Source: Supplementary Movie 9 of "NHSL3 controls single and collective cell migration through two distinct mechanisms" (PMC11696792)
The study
The authors work mainly with MCF10A, an untransformed human breast epithelial cell line. They remove NHSL3, a member of the Nance-Horan syndrome protein family, put back individual isoforms or mutant forms, and measure how cells migrate alone or in monolayers.

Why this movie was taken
It compares four lines of dissociated single cells on fibronectin. Panels: top left, parental cells (Par); top right, NHSL3 knock-out (KO); bottom left, KO cells stably expressing the short isoform i3S (KO-i3S); bottom right, KO cells stably expressing i3S with one amino-acid substitution, R135D, designed from a structural model to disrupt binding to a partner protein (KO-i3S_R135D). The expressed proteins are GFP-tagged, but the images are greyscale transmitted light with no fluorescence shown. Blue lines are the tracks of selected cells, followed manually. One frame every 10 min, ×10 objective; printed clock in h:min, 00:00 to 07:20. Scale bar 40 µm.

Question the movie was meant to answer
How do the paths of single cells compare between the four lines, in shape and in how long a direction is kept?

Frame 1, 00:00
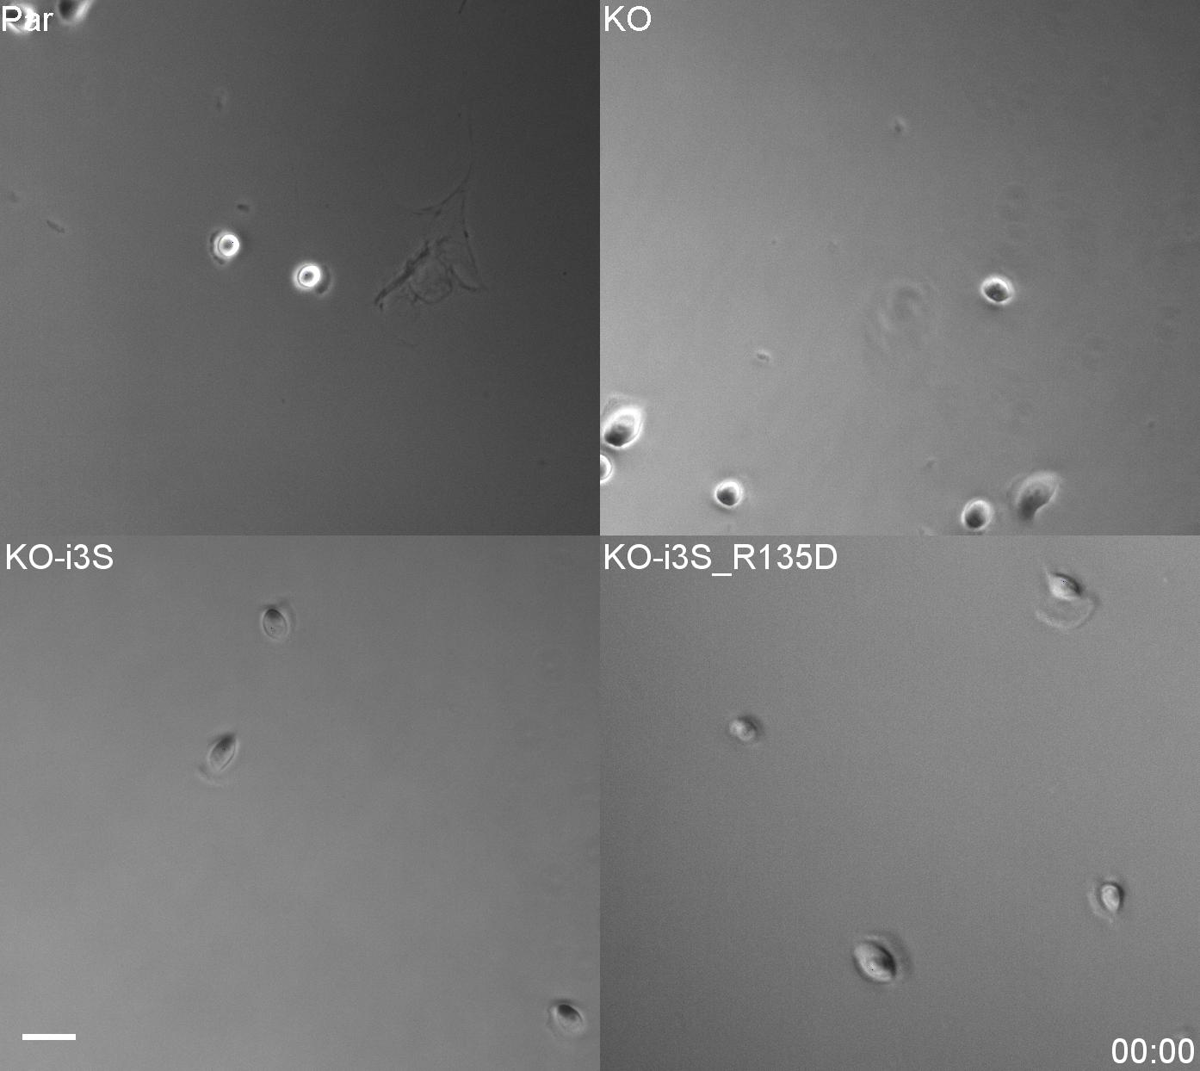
Isolated human breast epithelial cells are starting to crawl on fibronectin, free of the neighbours that would constrain them in a monolayer. Cells like these bind fibronectin through integrins and advance by polymerising branched actin, driven by Rac and the WAVE and Arp2/3 complexes, into a flat lamellipodium, while myosin contraction brings up the rear. A cell holds its course as long as one lamellipodium stays dominant, and turns when that front collapses or another competes with it. Other Nance-Horan family proteins act at this leading edge, so NHSL3 could plausibly tune how long a front lasts. The knock-out tests whether NHSL3 affects persistence, i3S whether the short isoform suffices to restore it, and R135D whether that requires binding its partner.

The cells begin at different stages of spreading. The two central parental cells are round and refractile, so they are still thick and barely spread. The knock-out line mixes compact cells with a few flattened ones, the i3S cells are mostly oval with a thin rim, and one R135D cell already has a broad, one-sided lamellipodium. With so few cells, and contrast differing between panels, these differences cannot be assigned to genotype. No tracks exist yet, so directional persistence cannot be judged.

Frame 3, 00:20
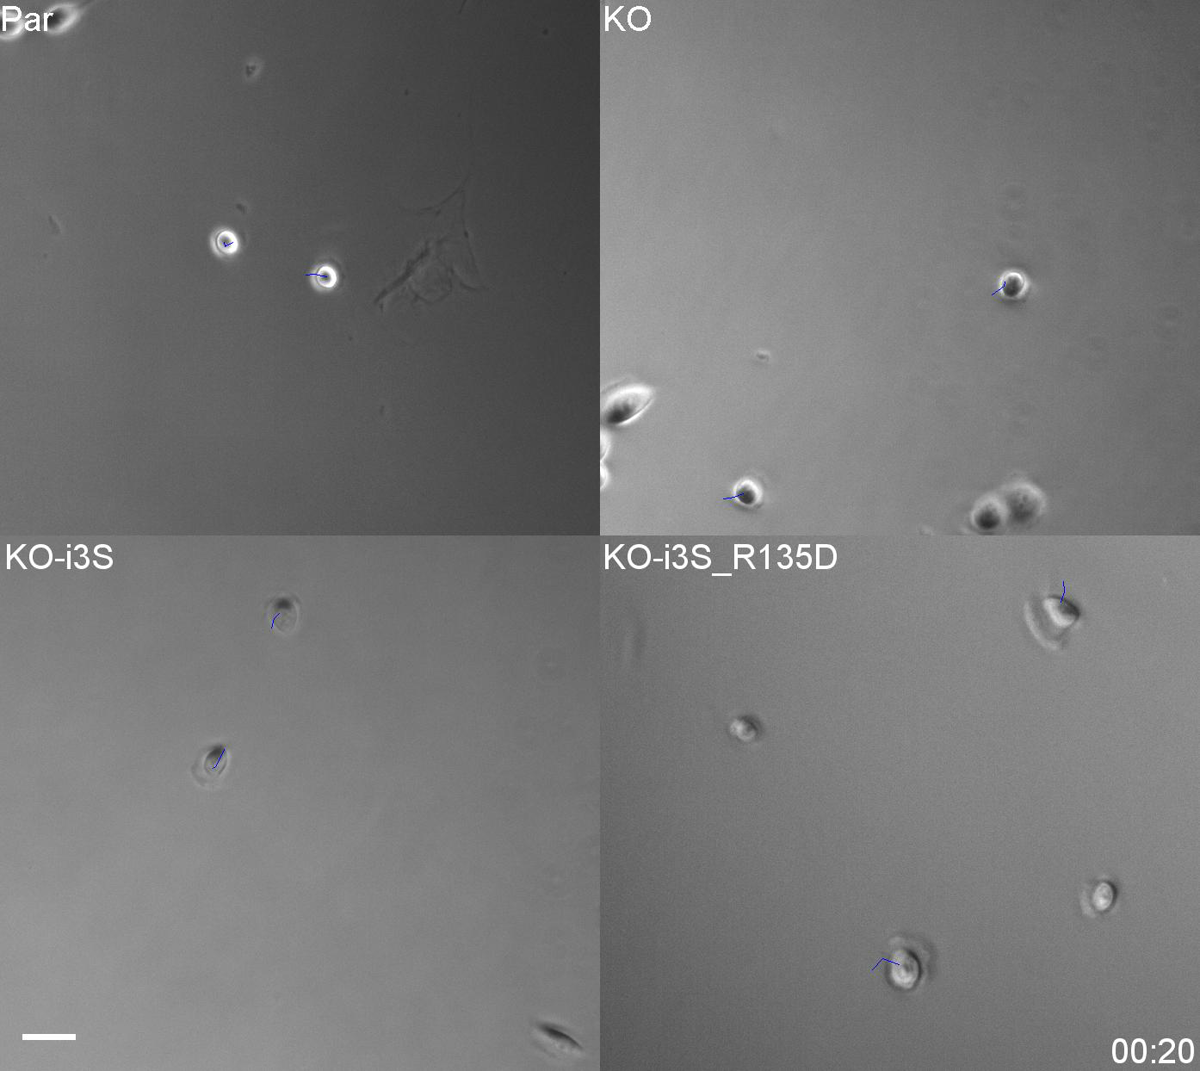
Most tracked cells are now polarised enough to crawl, and several move toward the side where a thin lamellipodium was already visible. This fits protrusion, adhesion to fibronectin and rear retraction working as one cycle. The upper R135D cell shows it best: its body advances roughly 18 µm in 20 min behind a broad front, which also swings to one flank, so the actin-rich edge is being reoriented rather than lost. The lower i3S cell likewise follows its rim.

One parental cell moves about 12 µm while still refractile, so a thick body does not mean a stationary cell; its tracked neighbour barely shifts. Both tracked knock-out cells advance about 13–15 µm, so loss of NHSL3 has not abolished motility in them. The lower R135D cell bends its path sharply between its two steps, probably as a different part of its edge took over. Two steps per cell cannot separate persistence by genotype. Two untracked knock-out cells now touch, and one has lost its crescent shape.

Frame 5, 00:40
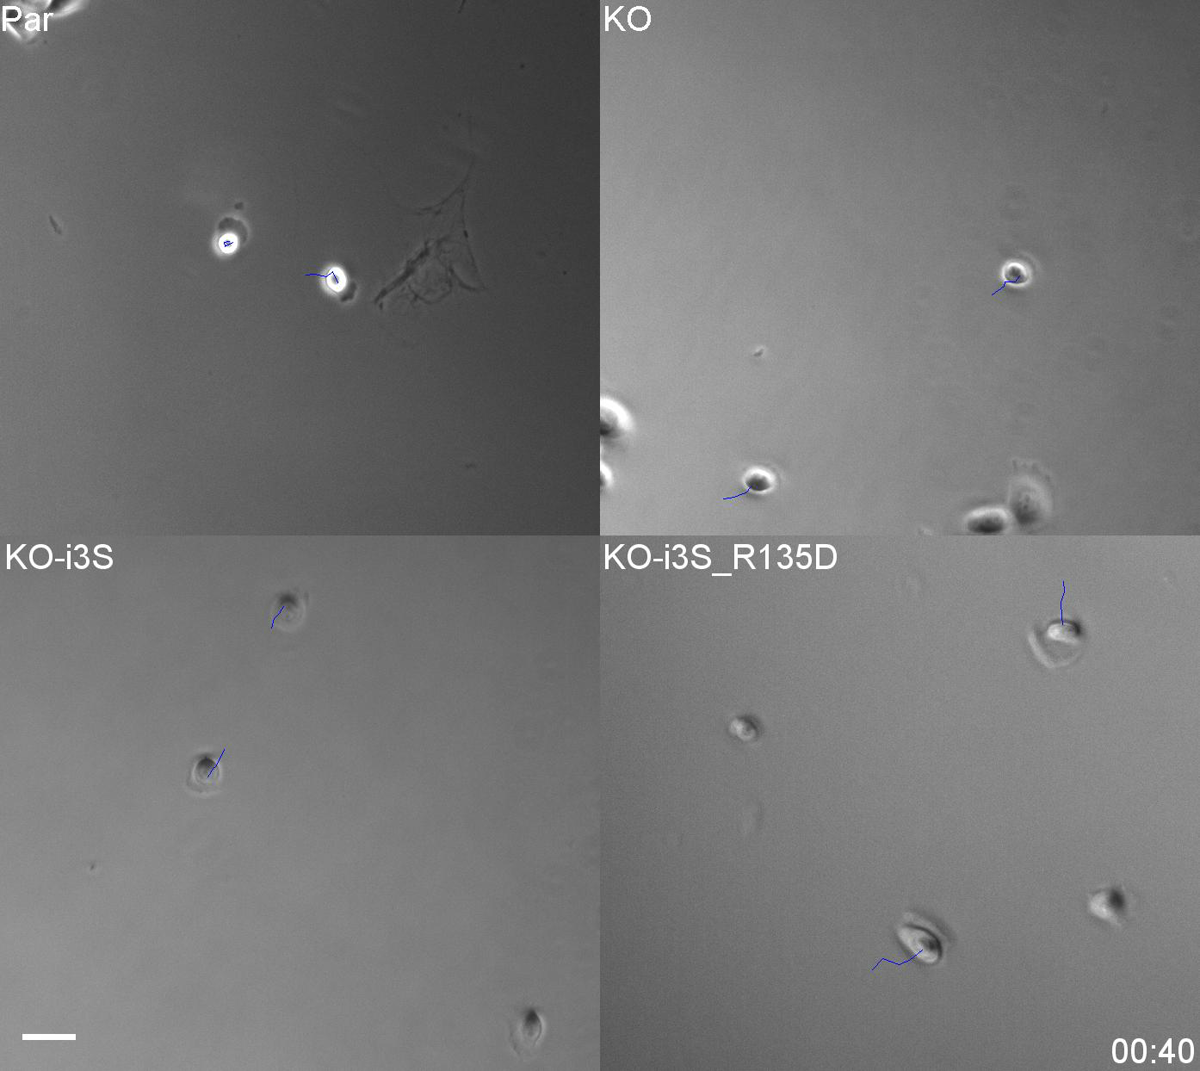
The tracked parental cells are starting to spread on one side: each still has a thick, refractile body but now lays a thin sheet on the fibronectin, the left one near its upper edge and the right one ahead and below. Attachment probably lets local branched actin flatten that edge. The left cell stays put, and the right one's path kinks toward its new sheet, so protrusion can precede body movement.

The upper R135D cell swings its lamellipodium to the other flank and back within 20 min, yet its body runs nearly straight for about 15 µm, so a shifting front need not turn a cell if the swings cancel. The lower R135D cell, after its early zigzag, holds one heading for roughly 20 µm behind a broad front.

Both tracked knock-out cells continue roughly onward, as do both i3S cells, so no genotype difference is clear yet. One of the touching knock-out cells extends a ragged lamella along its free edge, possibly because contact suppresses protrusion elsewhere.

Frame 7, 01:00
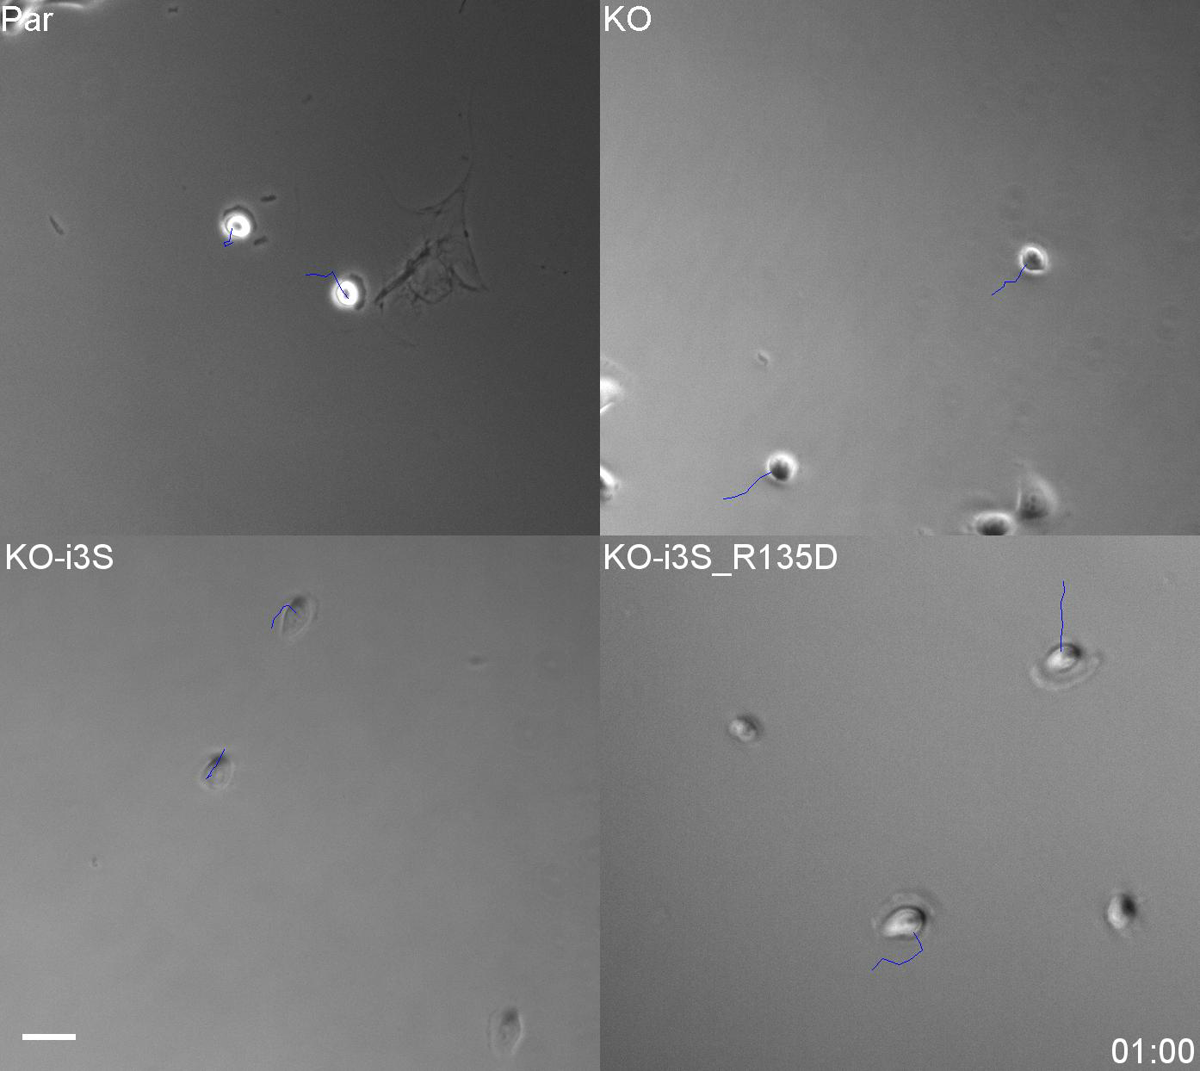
The parental cells now convert spreading into travel: each thick body moves about 14–16 µm toward the thin sheet it had laid down earlier, which supports protrusion leading and the body following. The right cell's sheet now faces a flattened neighbour, though the two show no clear contact.

Steering differs from cell to cell. Both knock-out cells keep their general course for another 17–20 µm, and the upper R135D cell runs straight on behind a front now more evenly spread across its leading side. The lower R135D cell instead curves through more than a right angle while keeping a broad lamellipodium, probably because the dominant part of its edge moved around rather than collapsing. Both i3S cells also change course: the upper one bends sharply and the lower one doubles back, suggesting a new part of the edge took over. Turns occur in two lines, so one hour cannot show a genotype effect.

The untracked knock-out cell's ragged lamella has narrowed to a peak, so that protrusion was short-lived.

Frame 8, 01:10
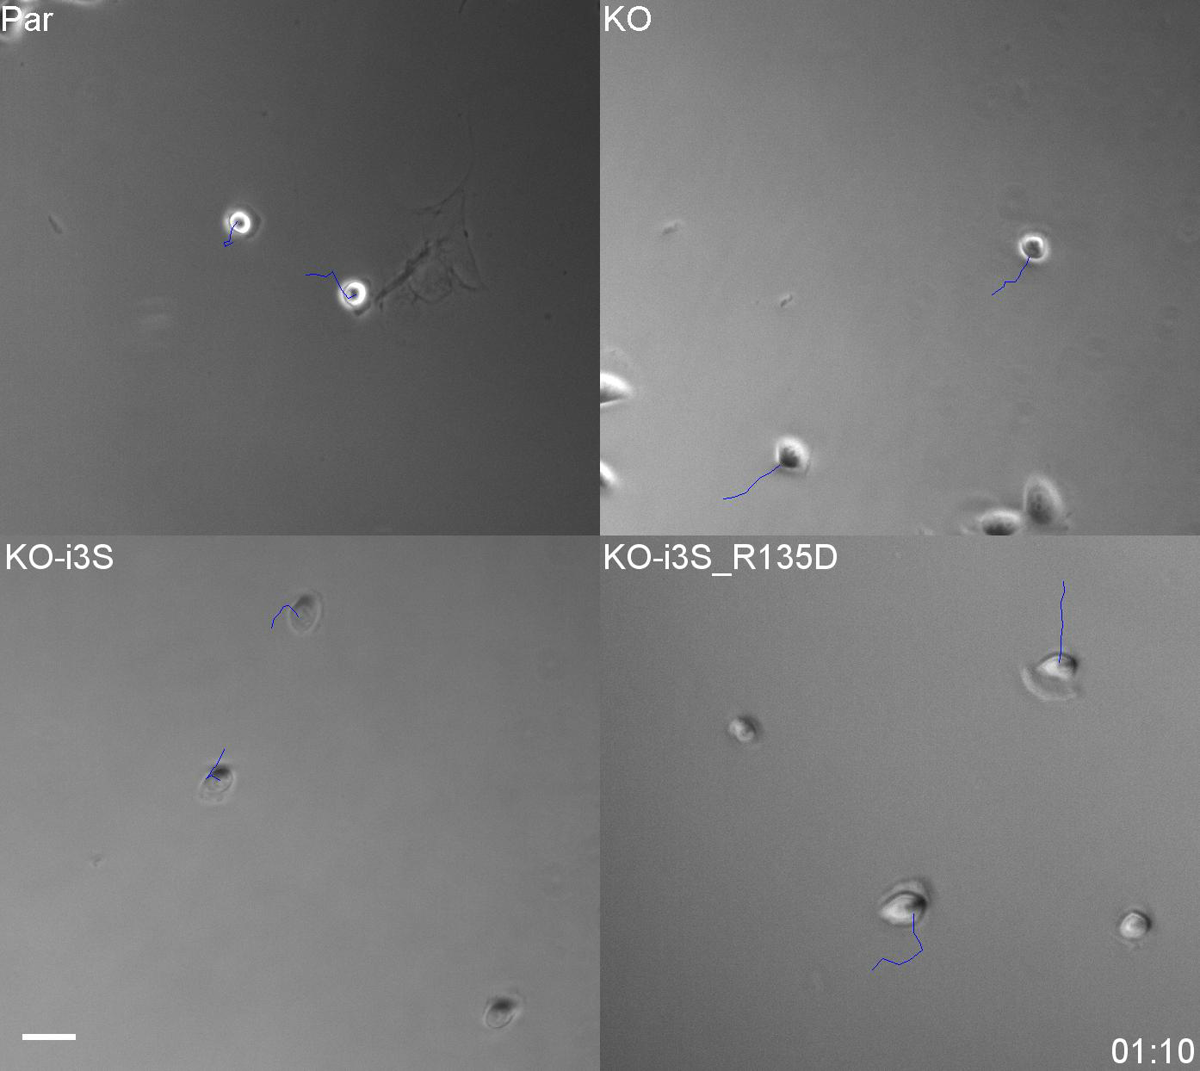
The cells now differ mainly in how they reorganise their fronts, and a reshaped front again does not always mean a turn. The upper R135D cell withdraws its lamellipodium from one flank and enlarges it on the other, yet its body keeps nearly straight for another 7–8 µm. The lower R135D cell loses much of the side portion of its sheet and continues about 11 µm toward what remains, so its earlier curve seems to be settling into a new heading.

The lower i3S cell reverses again, moving about 10 µm toward a thin sheet at its original front. Its doubling back was therefore brief, probably because a competing edge failed to stabilise. The upper i3S cell keeps its new course. Both tracked knock-out cells persist for about 9–12 µm, while the untracked one retracts its peak and becomes a smooth oval beside its neighbour.

Both parental cells slow to roughly 3–5 µm; the right one now nearly reaches the flattened cell, but contact is unclear. Line differences remain unresolved.

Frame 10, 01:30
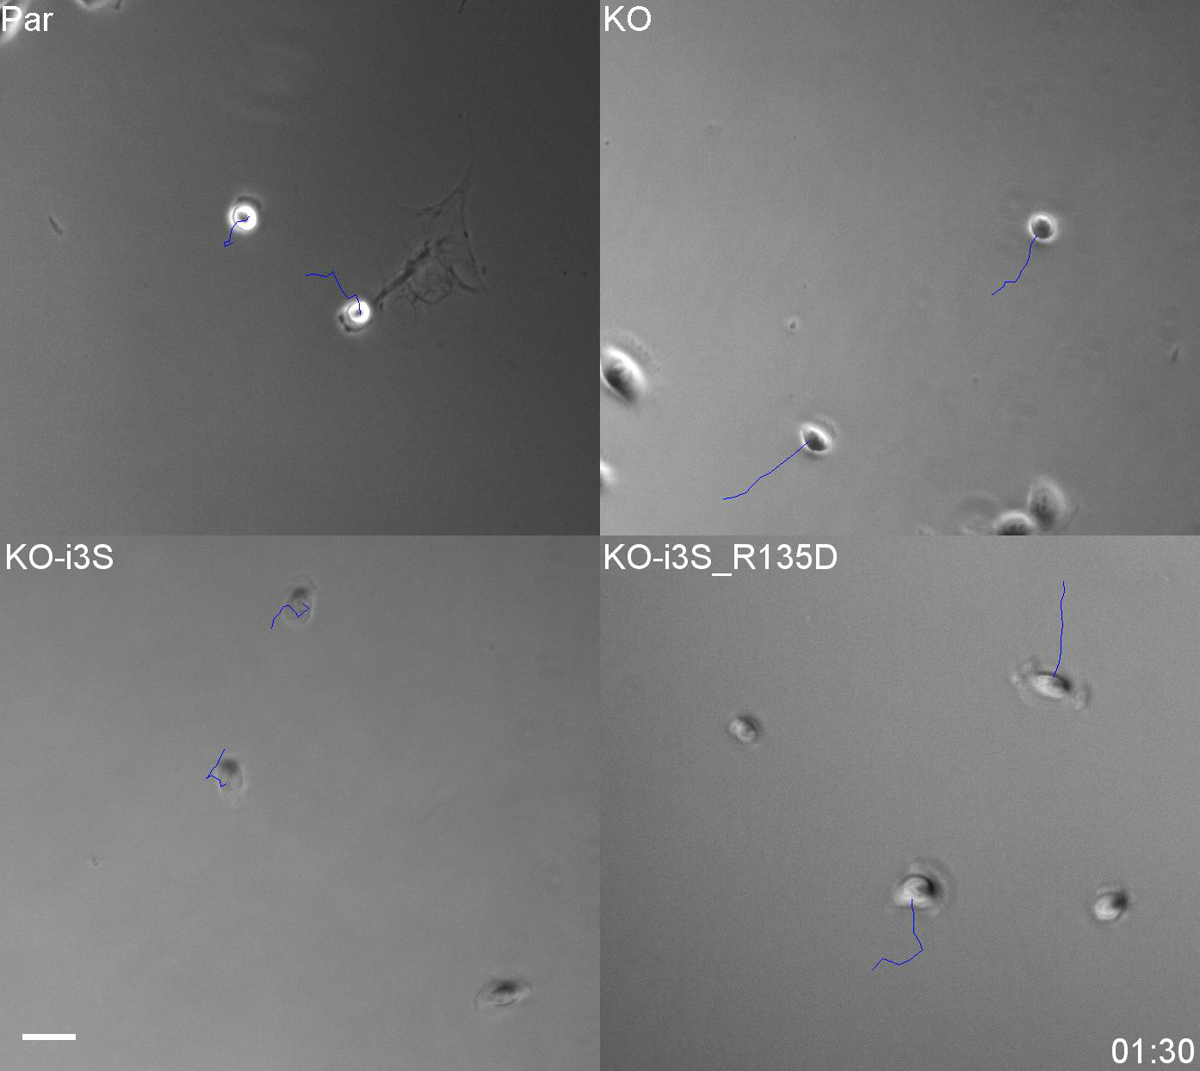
The upper R135D cell now splits its front. Its single broad lamellipodium persists at first, then gives way to two ruffled lobes at opposite flanks, with the body drawn out between them. Two actin-rich edges are probably competing, and the body advances only about 10 µm with a slight bend; whether one lobe wins will decide its course. The lower R135D cell swings its sheet from one flank to the other while moving about 11 µm on its recent heading.

Both i3S cells make short steps and keep turning: the upper one hooks back and the lower one veers again, so neither front stays dominant. In contrast, the knock-out cells hold direction for about 15 and 25 µm. This is the first hint that i3S shortens persistence, but two cells per line cannot establish it.

The right parental cell turns beside its flattened neighbour and protrudes on the side facing away. This could be contact inhibition of locomotion, although contact remains unproven. The neighbour has also kept the same outline since the start, so it may be a quiescent cell or a dead remnant; if it is not alive, the turn would be a response to an obstacle or simply spontaneous.

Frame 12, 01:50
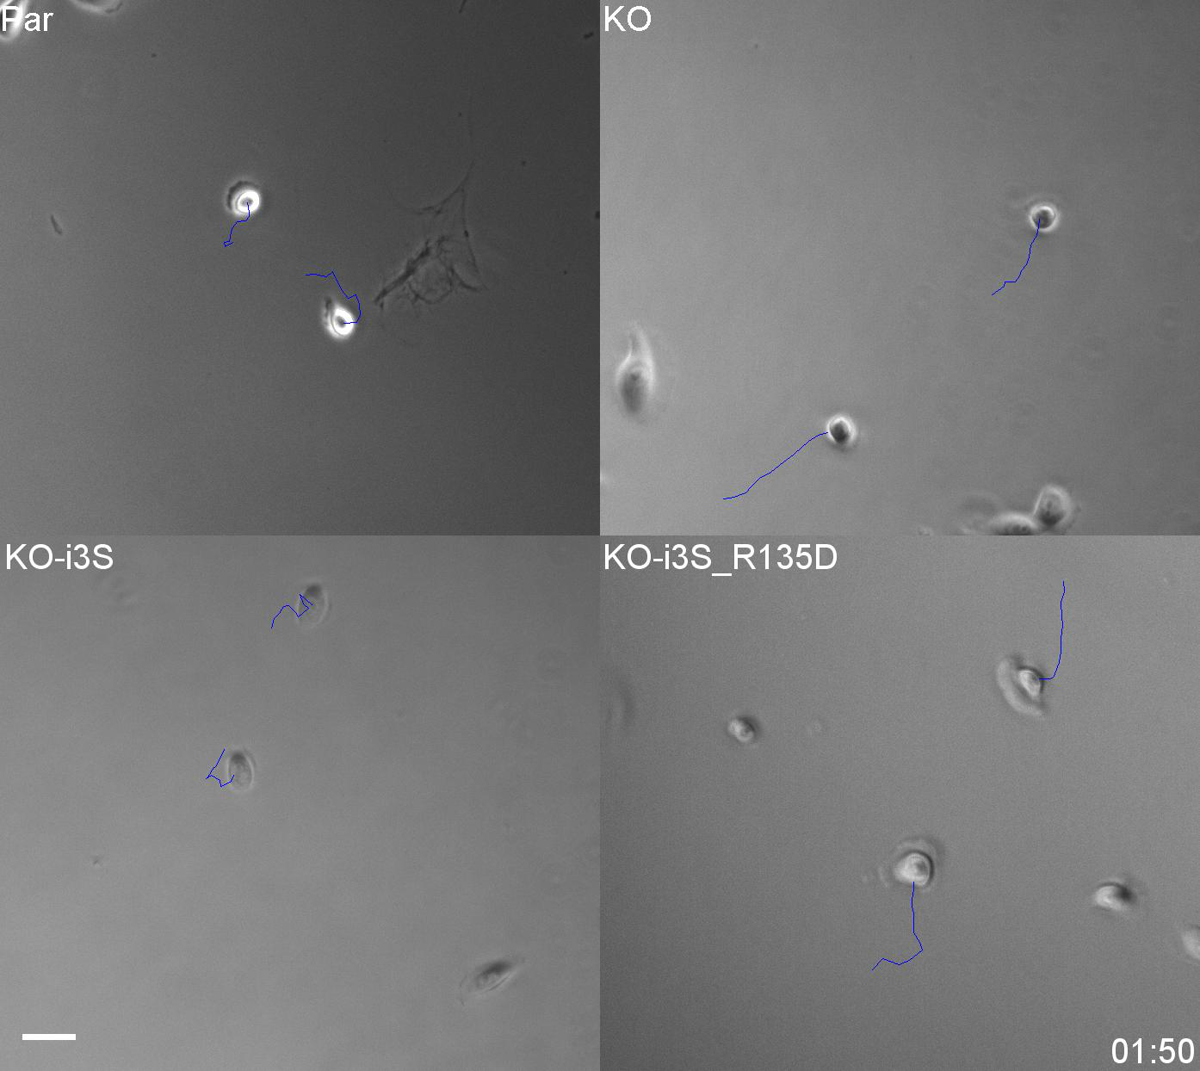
The upper R135D cell resolves its split front: by 01:40 one lobe has enlarged while the opposite one has disappeared, and by 01:50 the survivor is a broad crescent. The body follows about 15 µm, turning nearly at a right angle to its long, straight path. Here competition between two edges preceded a real turn, probably because actin assembly and adhesion consolidated in the winning lobe. The lower R135D cell instead keeps its heading behind a front-facing lamellipodium.

The right parental cell moves about 14 µm behind its new sheet, opening a gap from the flattened neighbour. That fits contact inhibition, but a spontaneous turn is still possible. The other parental cell also follows its sheet.

The upper i3S cell zigzags again, whereas the lower one keeps moving toward its thin rim, so frequent turning is not uniform in this line. The lower knock-out cell continues about 20 µm on nearly the same course; the upper slows but does not turn.

